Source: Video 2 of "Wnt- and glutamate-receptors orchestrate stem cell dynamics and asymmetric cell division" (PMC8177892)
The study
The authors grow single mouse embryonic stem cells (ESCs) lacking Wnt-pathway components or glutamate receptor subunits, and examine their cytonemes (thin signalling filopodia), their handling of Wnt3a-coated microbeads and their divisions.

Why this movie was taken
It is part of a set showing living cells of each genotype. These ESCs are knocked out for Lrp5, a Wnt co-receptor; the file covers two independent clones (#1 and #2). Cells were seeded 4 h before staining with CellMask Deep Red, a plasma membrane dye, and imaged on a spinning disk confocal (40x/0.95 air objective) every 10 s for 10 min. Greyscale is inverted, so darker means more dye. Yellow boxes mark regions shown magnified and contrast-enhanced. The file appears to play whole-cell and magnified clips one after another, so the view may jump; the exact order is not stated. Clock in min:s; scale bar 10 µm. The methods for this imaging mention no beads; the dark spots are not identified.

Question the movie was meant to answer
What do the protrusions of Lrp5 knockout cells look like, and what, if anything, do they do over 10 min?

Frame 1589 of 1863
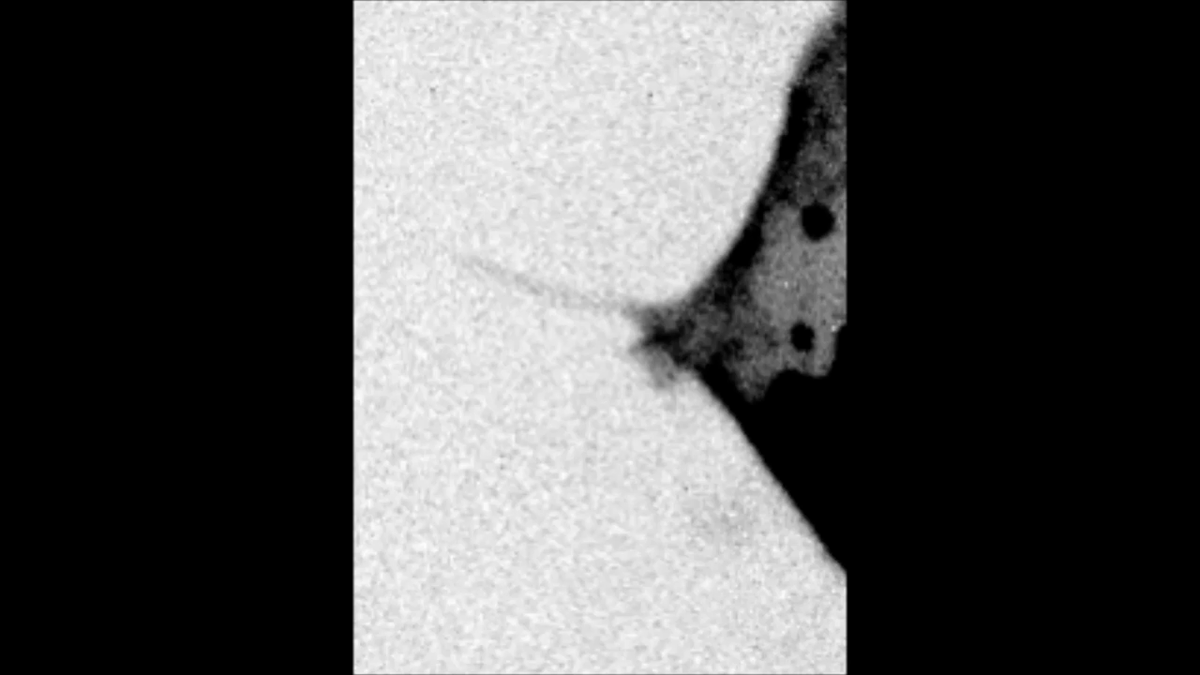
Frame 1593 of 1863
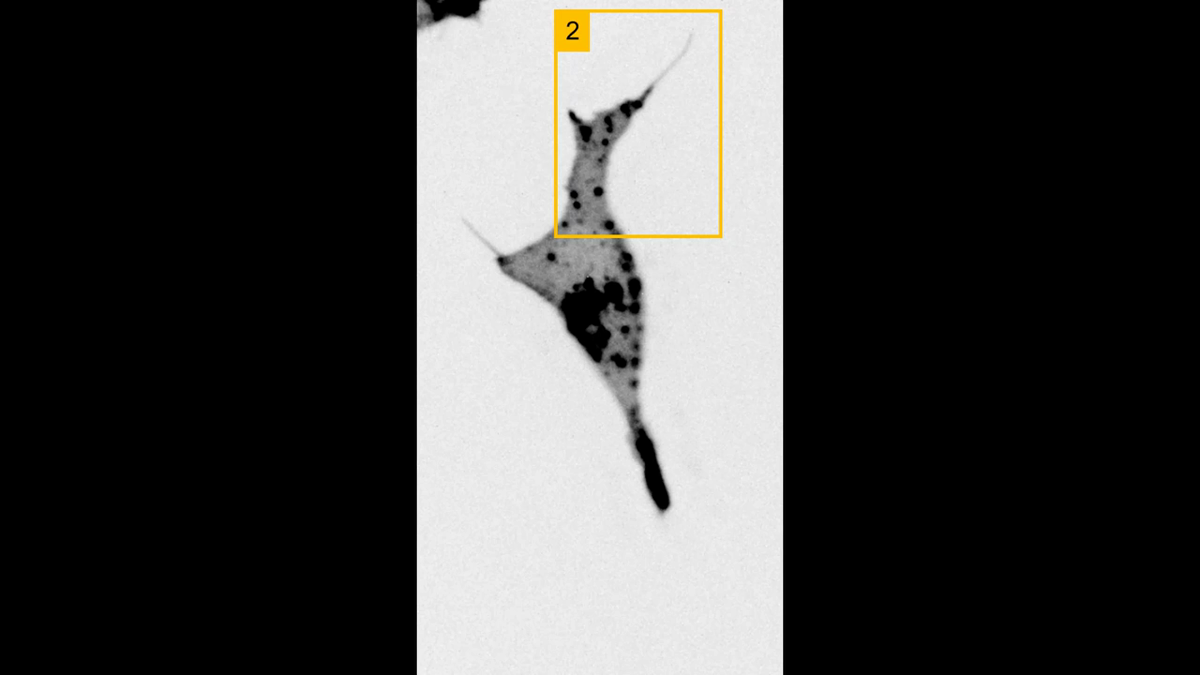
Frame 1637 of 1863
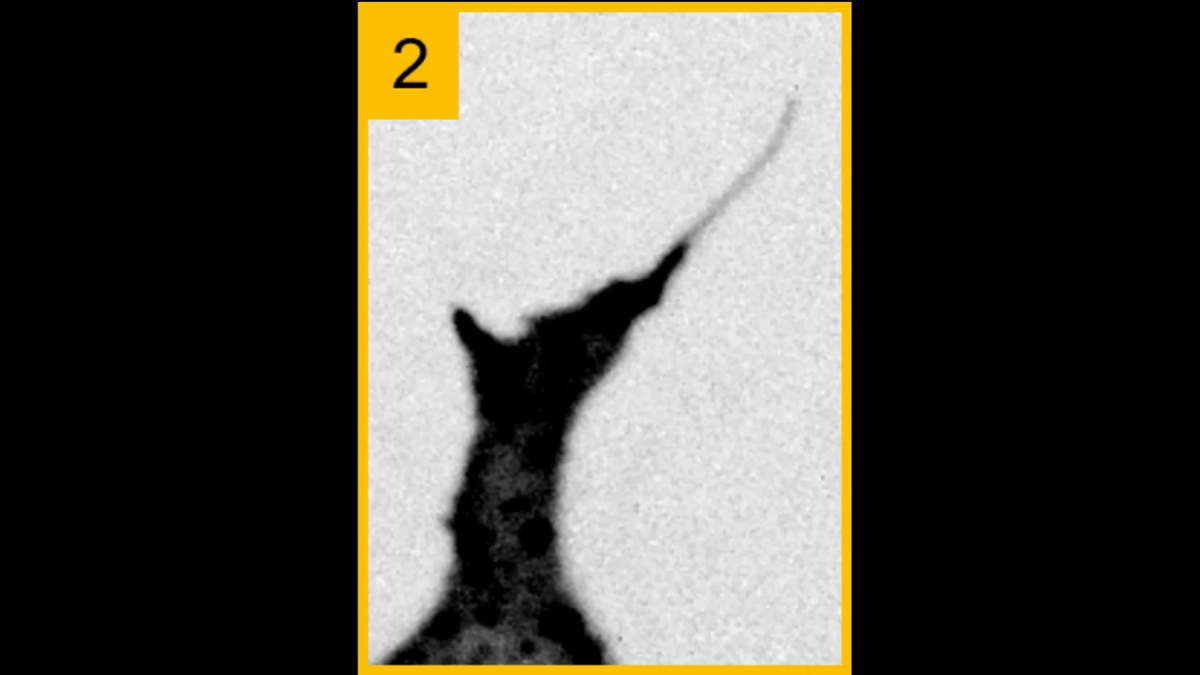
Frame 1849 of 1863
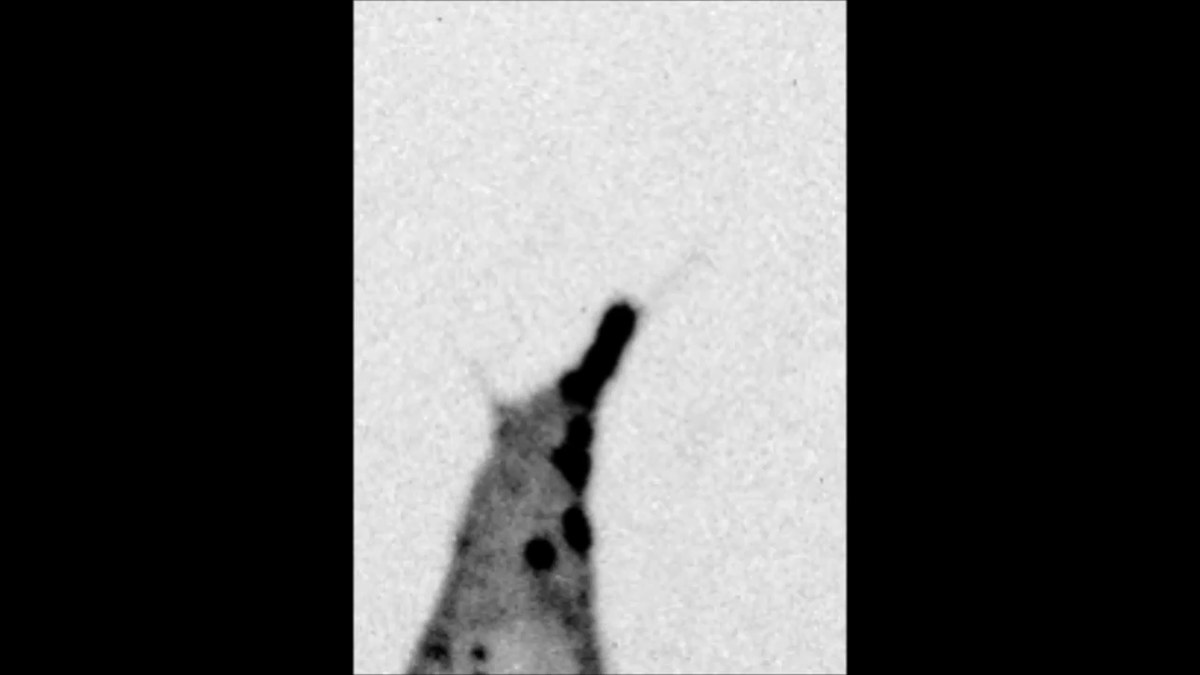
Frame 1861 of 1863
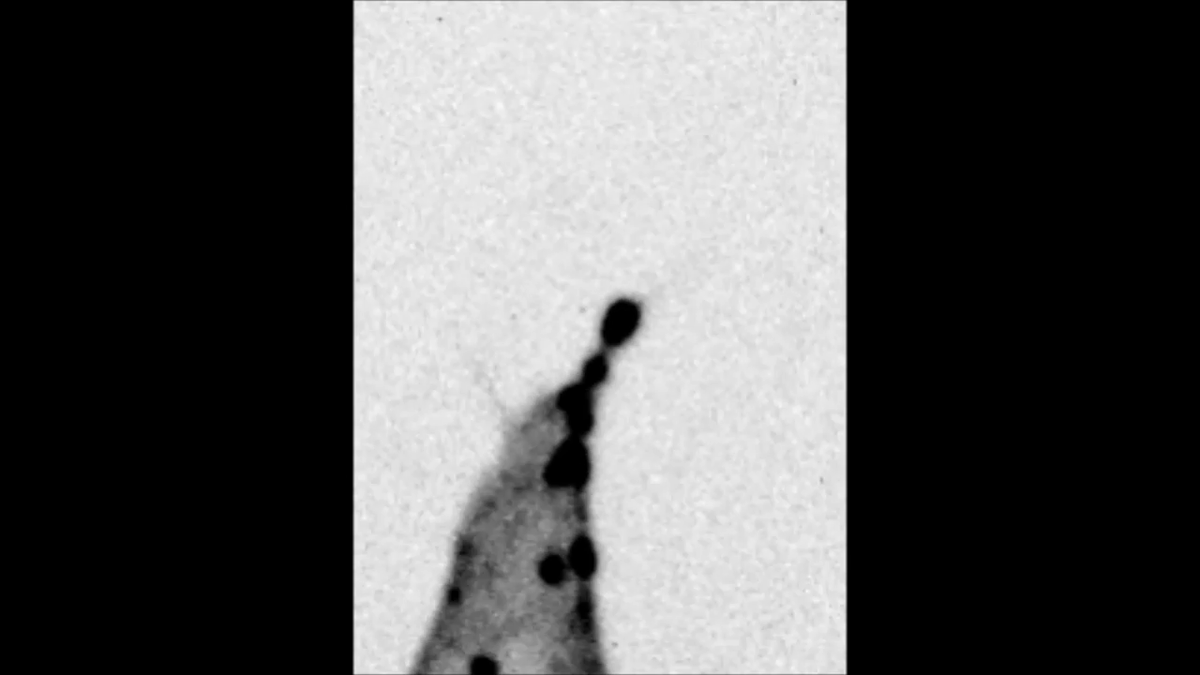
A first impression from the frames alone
A dense prong necks and refills, then separates into an end bulb, a small bead and necks. Seen: at 1849 the prong is a continuous club; at 1861 it is a bulb, a smaller bead and dense bodies joined by thin necks. The notes record two earlier neckings that refilled. Established: membrane tubes under raised tension or with a disrupted cytoskeleton can pearl. Inference: this may be pearling, drainage around large endosomes, or single-file endosomes becoming visible as the cytoplasm thins. Reversibility within tens of seconds suggests a fluctuating balance of tension and cytoplasmic flow, not damage.

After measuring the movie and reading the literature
Dye-dark bodies part and rejoin in cell arms
In one mutant stem cell, dense bodies in a narrow arm separate and close up again, and the one normal cell examined does the same more often; these are probably dye-filled vesicles queueing in the arm, although no marker tests that.

What causes the beads is untested: there is no vesicle or cytoplasm marker, one focal plane, no tension change, and saturated bodies cannot be tracked. What follows is one arm of one Lrp5 knockout cell, compared with one cell per other clip.

The arm does end as a bulb, a smaller bead and thin links. The same cell is shown twice, and matching the clips puts this at about 9:50 in both. In the less stretched whole-cell clip two bodies lie about 4 um apart and the link is still dark, so the last necking is partial. A fixed rule finds a separate end body in 9 of 45 frames: one run between about 1:40 and 3:10 and one late frame; a looser cut-off gives 4 of 45. The reader's two earlier neckings therefore count as one episode. The "continuous club" before the end is largely display: the magnified clip turns cytoplasm almost black, and the other clip already shows two touching bodies.

The bodies resemble the round dark bodies within the cell and join a row along its edge. I infer dye-filled vesicles in single file, about 70% likely. In the Lrp5/6 double knockout, an arm carries about five such bodies per frame and narrows only slightly between them (gap-to-body width 0.91, 43 frames). Bodies can thus be distinct without deep necks.

Several results go against a simple vesicle reading. In that arm width and darkness correlate at 0.53, as blur would give but also as real swelling would. The Lrp5 arm narrows more (0.61-0.78), and its 3.3 um bulb exceeds any simulated body. The simulation shows that blur can mimic a neck, not that it does. Pearling, where the membrane tube itself beads, keeps about 20%.

The separation does not need loss of Lrp5: the wild-type cell shows it in 49 of 89 frames (20 of 89 at the looser cut-off) and an Lrp6 knockout cell in 14 of 44. It is absent in the GriA3/4 knockout club (0 of 33) and the beta-catenin knockout cell (0 of 89).

The paper pictures such bodies, including this cell, in Figure 1-figure supplement 2 and Figure 6-figure supplement 1, without describing them in the passages read. Vesicles moving in thin cell tubes are known (PMC5400557). What is left as new is small: parting and rejoining within minutes in a few stem cells. A vesicle marker plus a cytoplasm marker, unsaturated and in several planes, would settle it.

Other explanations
1. Pearling (a shape change of the whole membrane tube), alone or combined with vesicle packing, about 20%. For: bulb, bead and neck; reversible; deeper waist than in the Lrp5/6dKO arm; width and darkness correlate. Against: unequal bodies that resemble internal ones; spacing over radius about 2.6-3.9 (3.9 um over 1.0-1.5 um), below the 2 pi of a plain Rayleigh-type instability. That is weak evidence, since blur, saturation and cytoskeleton all affect it (inference).
2. Display effect alone, about 5%. For: stretch, clipping and fading are measured, and the count falls from 9 to 4 of 45 with the cut-off. Against: the core waist changes in the less stretched clip too.
3. Focus, tilt or folded membrane, about 5%. One plane, so not excluded.
The reader's inference that reversibility shows a balance of tension and cytoplasmic flow is untested.

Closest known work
Nearest: PMC5400557 (opened), lysosomal/endosomal vesicles moving in thin tubes between carcinoma cells, about 8 nm/s. Same: vesicles in a narrow protrusion. Differs: bridges between cells, with markers; no ESCs.
PMC8748971 (opened): lysosome-filled axon swellings that form and resolve over hours. Same: reversible, organelle-packed. Differs: JIP3-deficient neurons, slower.
PMC7132109 (opened): tubulin restricted to large ESC cytonemes. No vesicle or beading result in passages read.
PMC7018976 (opened): theory of beaded nanotubes, reviews pearling; the rival.
PMC12415625 (opened): probe uptake, CellMask bleaching.
PMC8449058 (opened): ESC cytoneme protocol, nothing on this in passages read.
PMC7968926 (abstract only): Myosin 10 and vesicular transport in mouse cell cytonemes.
Left as new: only that dense bodies part and rejoin within minutes in arms of a few mouse ESCs.

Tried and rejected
Lrp5 specificity: rejected for the separation itself, since WT separates in 49 of 89 frames; one cell each, so no rate is compared. 'Beads occur in an evenly wide arm': narrowed after measurement (gap/body 0.91, correlation 0.53). 'Repeats in GriA3/4dKO #2': withdrawn for the separation (0 of 33). Pearling by spacing over radius: too weak to exclude it. Simulation: cannot discriminate. Connectivity-threshold measure: failed on visible gaps, discarded. Automatic spot count in the prong, 2-8 per frame: unreliable on saturated blobs. Tracking single bodies: not possible. Pairing the clips by counting frames was off by one to two time points; replaced by registration.

